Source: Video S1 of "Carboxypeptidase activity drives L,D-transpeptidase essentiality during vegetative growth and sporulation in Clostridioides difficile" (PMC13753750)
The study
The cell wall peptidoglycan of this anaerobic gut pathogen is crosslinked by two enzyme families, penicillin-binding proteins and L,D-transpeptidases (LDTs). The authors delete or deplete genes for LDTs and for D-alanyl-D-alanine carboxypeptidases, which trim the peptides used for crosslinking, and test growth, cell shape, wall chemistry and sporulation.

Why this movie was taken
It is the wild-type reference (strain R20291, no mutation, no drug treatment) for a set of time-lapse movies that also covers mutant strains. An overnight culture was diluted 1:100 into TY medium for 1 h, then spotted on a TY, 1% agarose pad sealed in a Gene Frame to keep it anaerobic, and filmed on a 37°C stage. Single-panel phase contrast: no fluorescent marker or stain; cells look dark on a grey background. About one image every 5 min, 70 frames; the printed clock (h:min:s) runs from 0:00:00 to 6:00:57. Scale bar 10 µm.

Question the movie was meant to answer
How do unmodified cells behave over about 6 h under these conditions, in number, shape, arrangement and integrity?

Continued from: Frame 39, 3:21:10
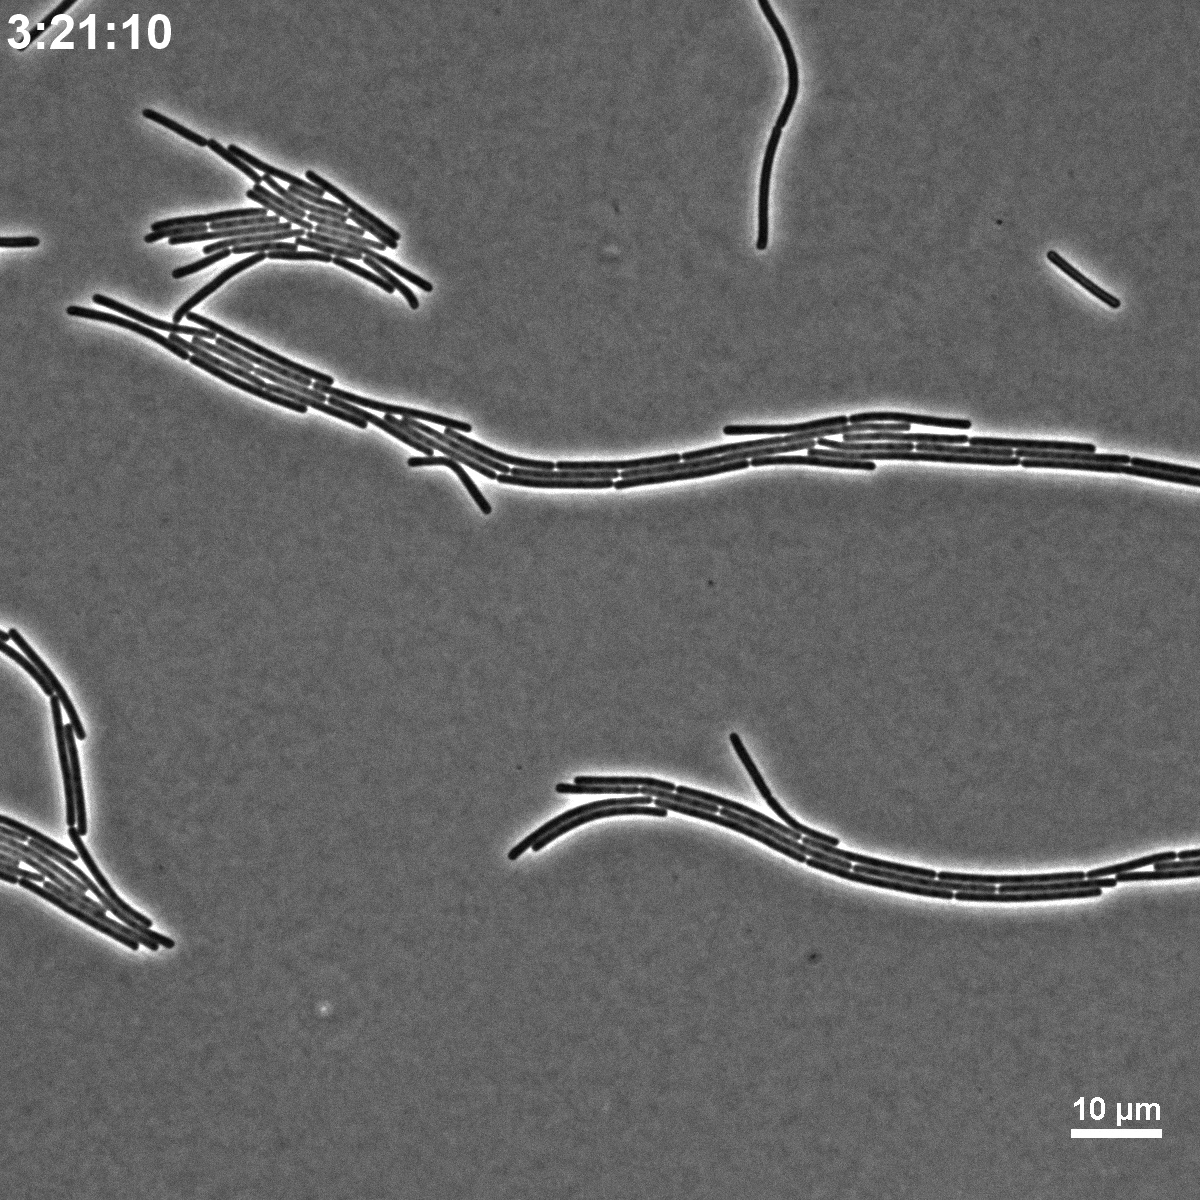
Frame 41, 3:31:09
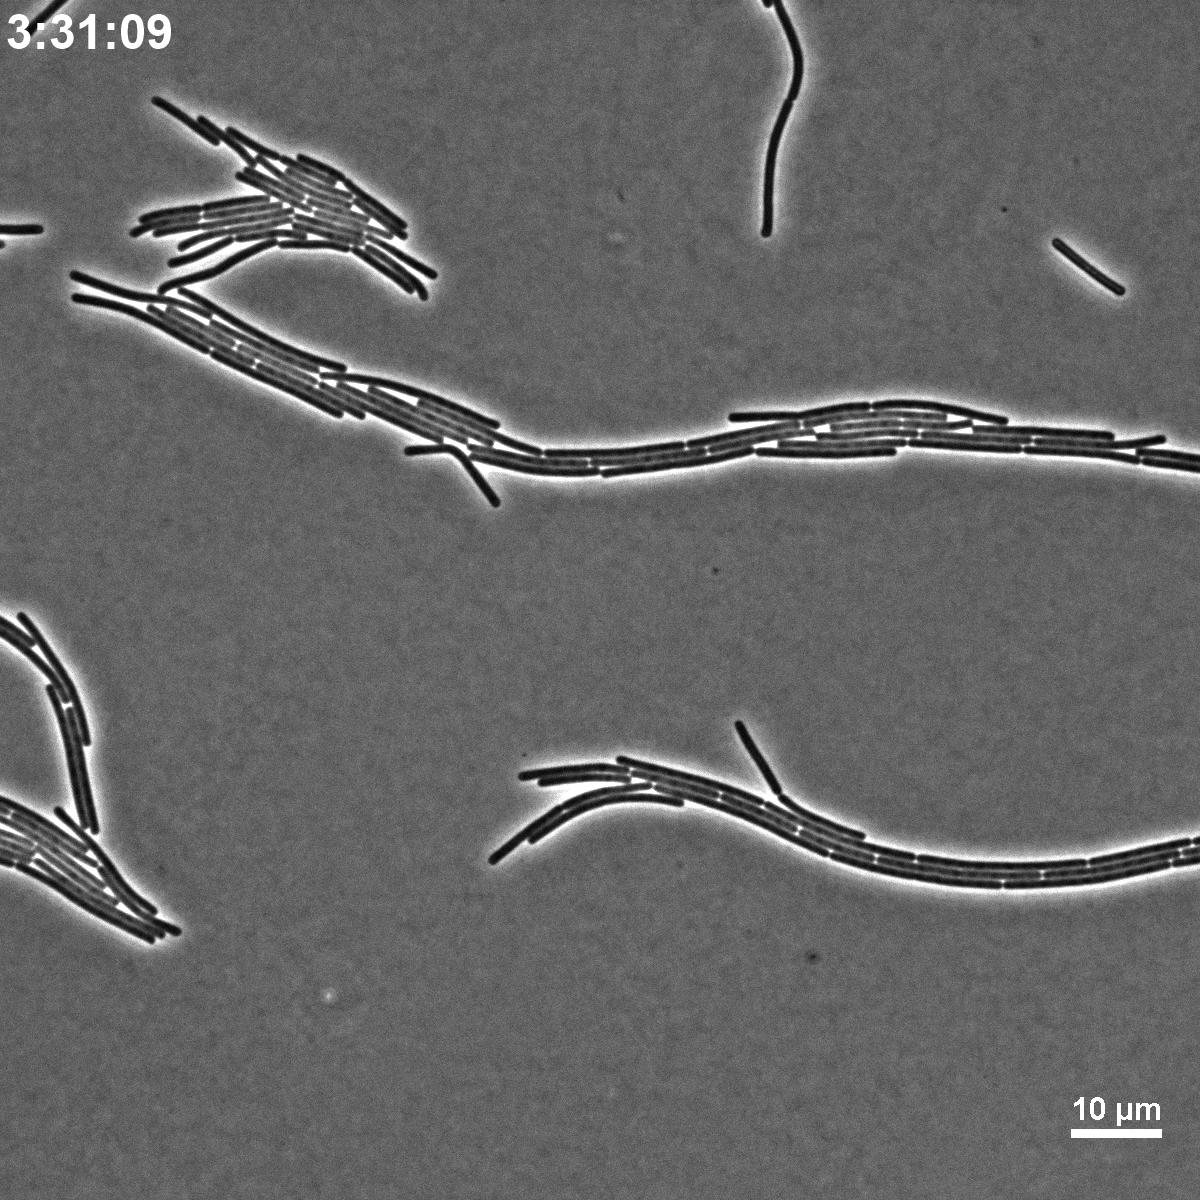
Cells are still splitting septa where chains bend or are crowded, and the freed ends move aside almost at once. In the lower bundle, the branching cell parts at its bend by 3:26, leaving daughters of about 9 and 10 µm. This second split at a bend in this lineage fits mechanical help for septal hydrolases, though it does not prove it. At the bundle's tip, the outer strand breaks by 3:31 and its new pole slips outside its sisters. Its end cell has advanced 6–7 µm while lengthening only about 1 µm, so growth behind it must have done most of the pushing.

In the upper bundle, two outer cells lengthen from about 13 to 15 µm (doubling in roughly 55 minutes), perhaps slightly slower growth, though errors are large. Downstream, a cut end splays outward.

The upright rod's shorter part gains about 12%. Another gap, just visible at the border, supports a hidden septum in its longer part. The isolated non-growing cell is unchanged, and nothing visibly lyses.

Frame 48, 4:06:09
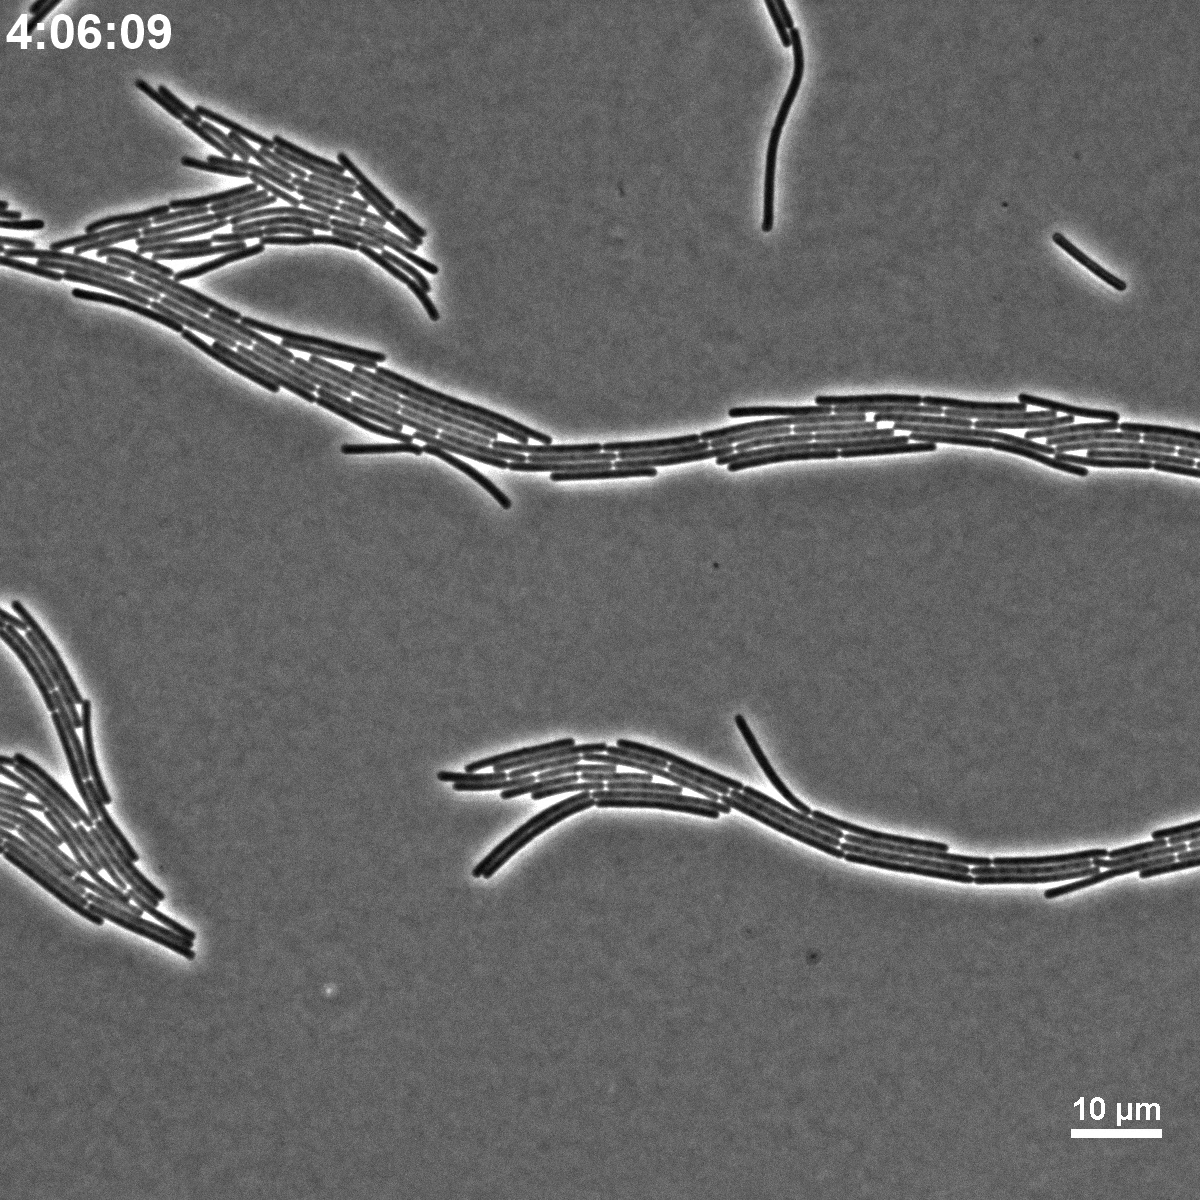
Growth is now thickening the bundles as well as extending them. Where the upper bundle was about four cells abreast it is now about six, because cells freed at split septa slide beside their sisters. Cells at its end beneath the compact pack move off the field, and the contact that began with a single pole broadens until, by about 3:56, strands of the two lineages lie together. At the field border, the longest rod's bundle and the strand that joined it have packed into a wedge several cells wide.

The bent pair beside the upper bundle lengthens from about 13 to 20 µm with one tip nearly fixed, while the branching cell's outer daughter goes from about 9 to 13 µm. Doubling times of roughly 55–65 minutes support the earlier hint of slowing; nutrient depletion, waste or crowding could contribute. In the lower bundle, the tip fans into more short strands, while its trunk still holds long, parallel chains.

Near the border, the upright lineage now lies side by side, so another junction has parted. Angular bright spots between poles are probably spaces among rigid rods, not spores or ghosts. The isolated cell hardly changes and stays phase-dark; no cell visibly bulges or lyses.

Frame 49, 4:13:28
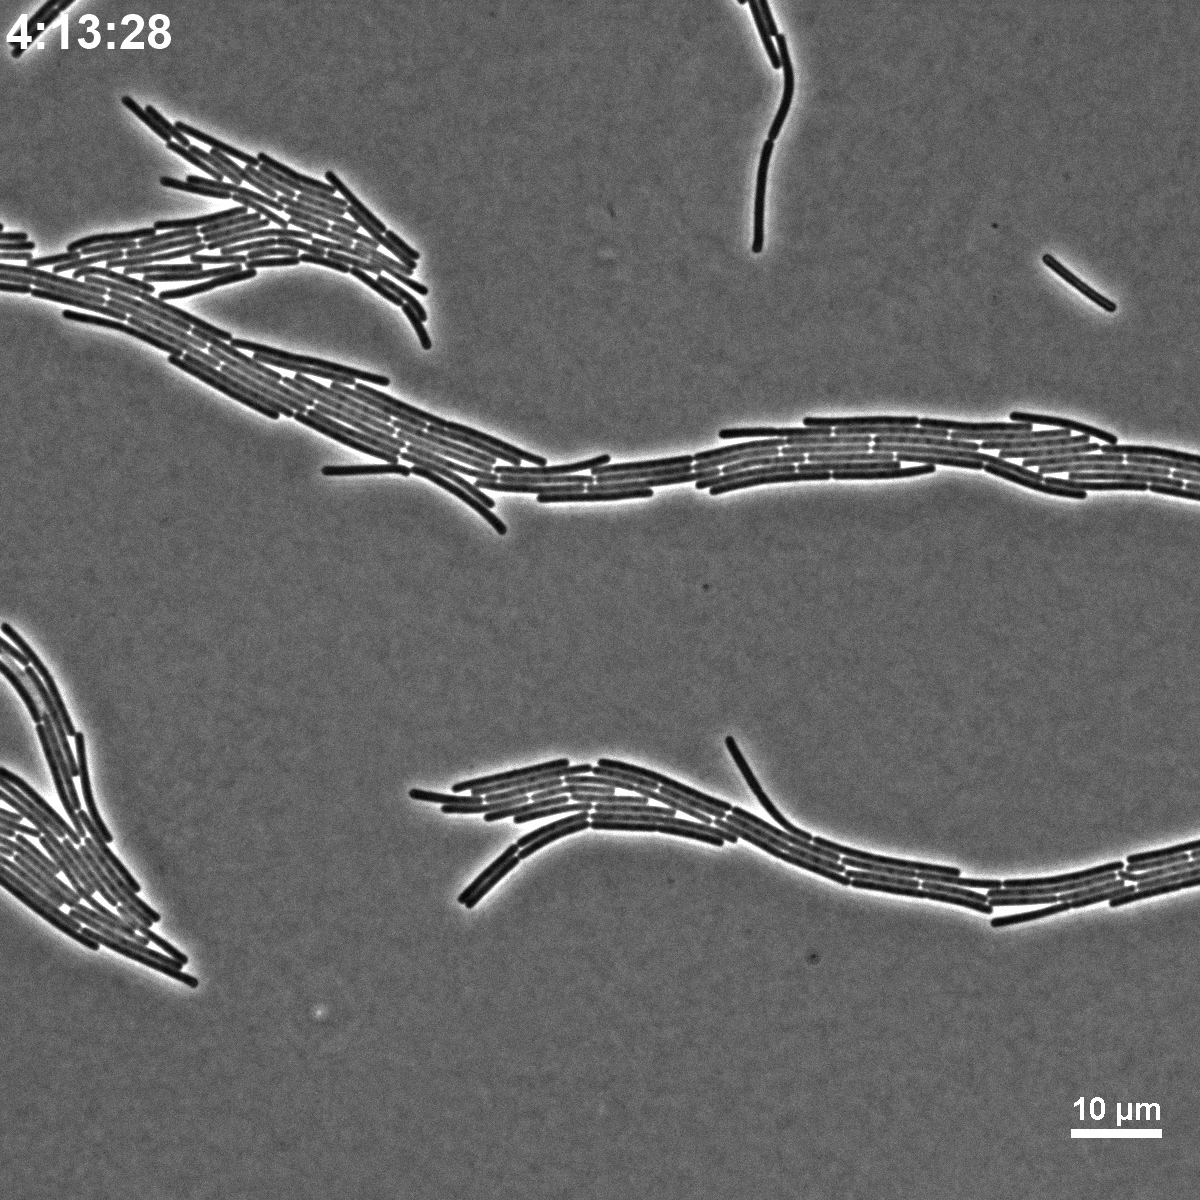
Another round of division is becoming visible, mainly in the lower bundle. The two parallel cells that splay from its tip reach about 16–17 µm, and both show a gap near mid-length at the same bend, leaving units of about 8 µm. This near-synchrony again fits sisters, while the shared kink fits bending helping to open septa. Cells elsewhere in this bundle also gain mid-length gaps. The upright lineage's outer stretch gains one too, after lengthening from about 22.5 to 24.5 µm.

In the upper bundle, a junction at the narrow waist parts and one freed end lifts over its neighbour. Farther along, cells extend or shift into angular gaps until their poles nearly meet, supporting the view that these were spaces. A loose end in the lower trunk slides about 5 µm, too far for its own growth alone, so cells behind it probably push it.

The bent pair lengthens from about 19.5 to 21 µm (doubling in roughly 65–70 minutes), consistent with slower growth. The isolated cell stays almost unchanged, and nothing visibly lyses.

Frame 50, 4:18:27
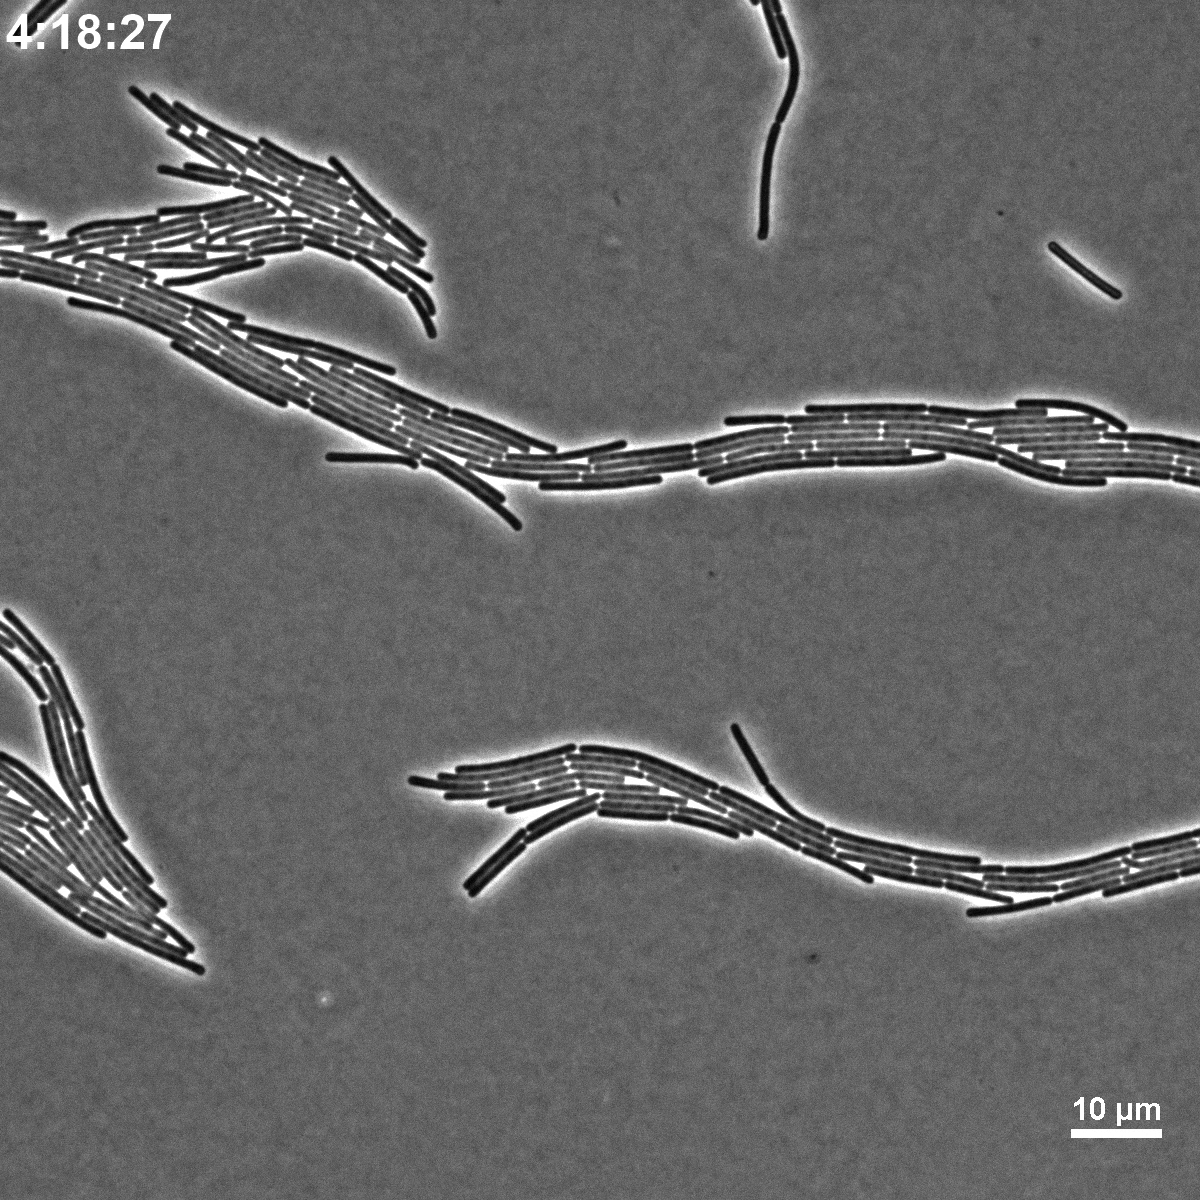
Cells in the lower bundle have finished another round of septation, and the new poles are moving apart at once. The protruding side cell, about 14 to 15 µm long, gains a gap near mid-length with a slight kink, leaving units of about 7 and 8 µm. Strands in the adjoining trunk open gaps at similar intervals. One older junction there parts, and its freed pole slips outside its sister. Farther along, two opposing ends that barely met now overlap by nearly 5 µm, probably driven by elongation of the cells behind each. At the border pack, a smooth arch turns into a sharp bend with gaps across it, again consistent with bending helping hydrolases cut septa.

Several cells in both bundles lengthen by 6–7%, a doubling time of roughly 50–60 minutes. Growth therefore remains slower than early on, but the 65–70 minutes estimated last time probably overstated any progressive slowing. Width stays even, the isolated cell remains unchanged, and nothing visibly lyses.

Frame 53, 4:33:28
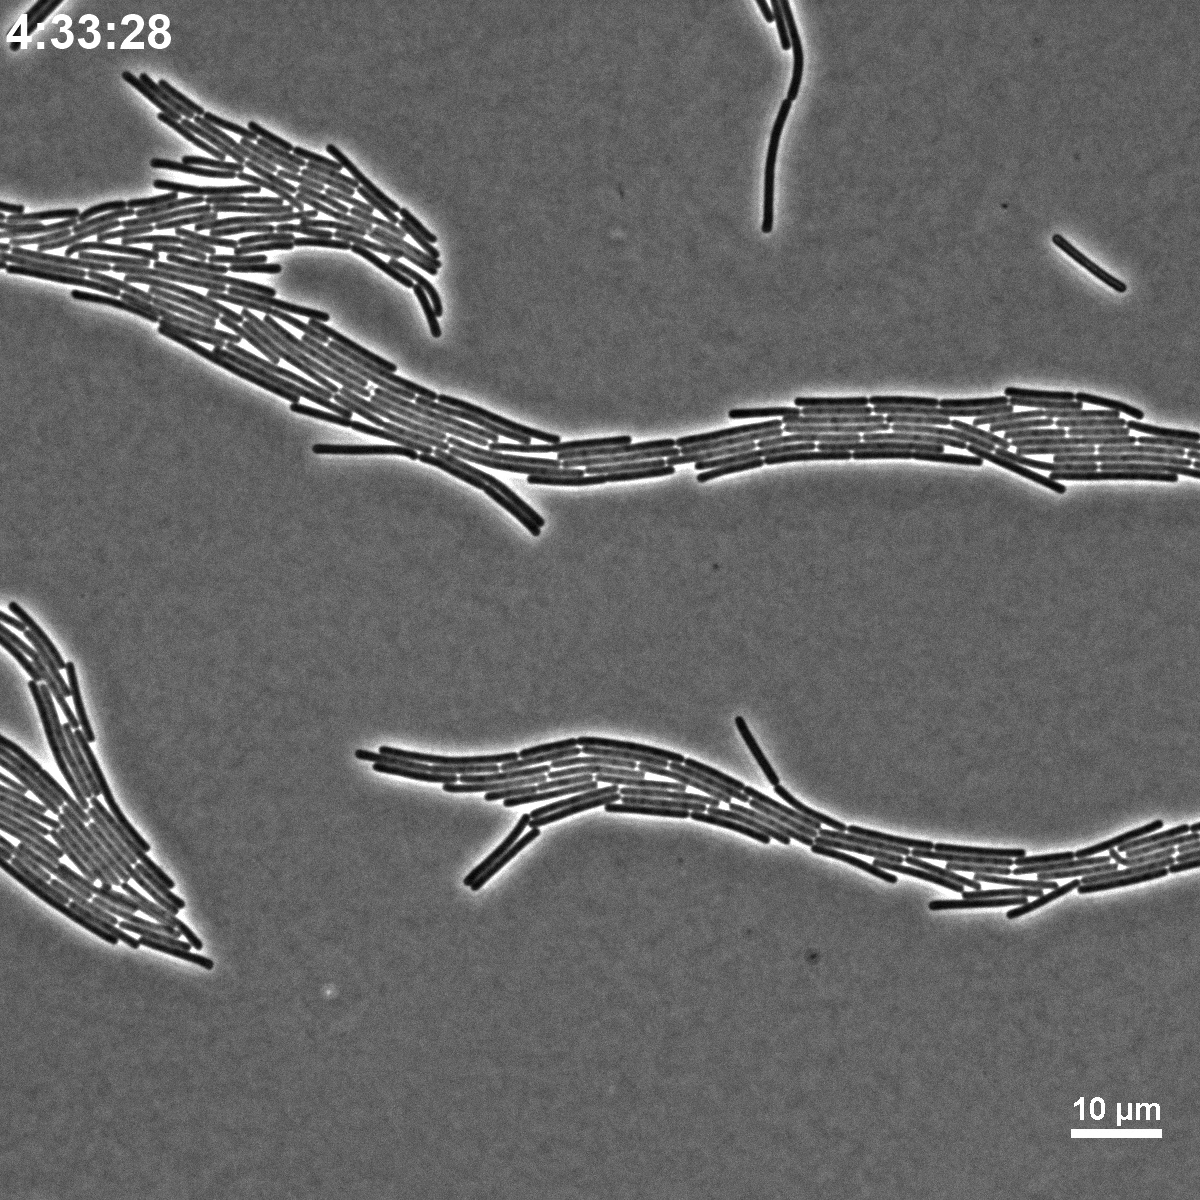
Growth in the upper bundle is now relieved by buckling into free space: where it meets the compact pack, a smooth strand breaks by 4:23 and its freed ends swing into the cleft. By 4:33 several short cells fill part of that cleft, so the two lineages form one broader, interleaved mass. Probably, elongation of cells behind pushes against the pack, and only strands whose septa have been split can give way.

The same release occurs elsewhere. In the lower trunk, two cut ends pivot outward by 4:33, one on each side, and the protruding side cell's units have separated more clearly at their kink. That bundle's tip advances about 6–7 µm.

Exposed cells, including the upright lineage's end cell (about 12.7 to 14 µm), mostly gain 9–13% in 15 minutes, though a few reach 20%. This suggests renewed slowing, and because that strand is uncrowded, depletion or waste is plausible. The isolated cell is unchanged; no lysis is visible.

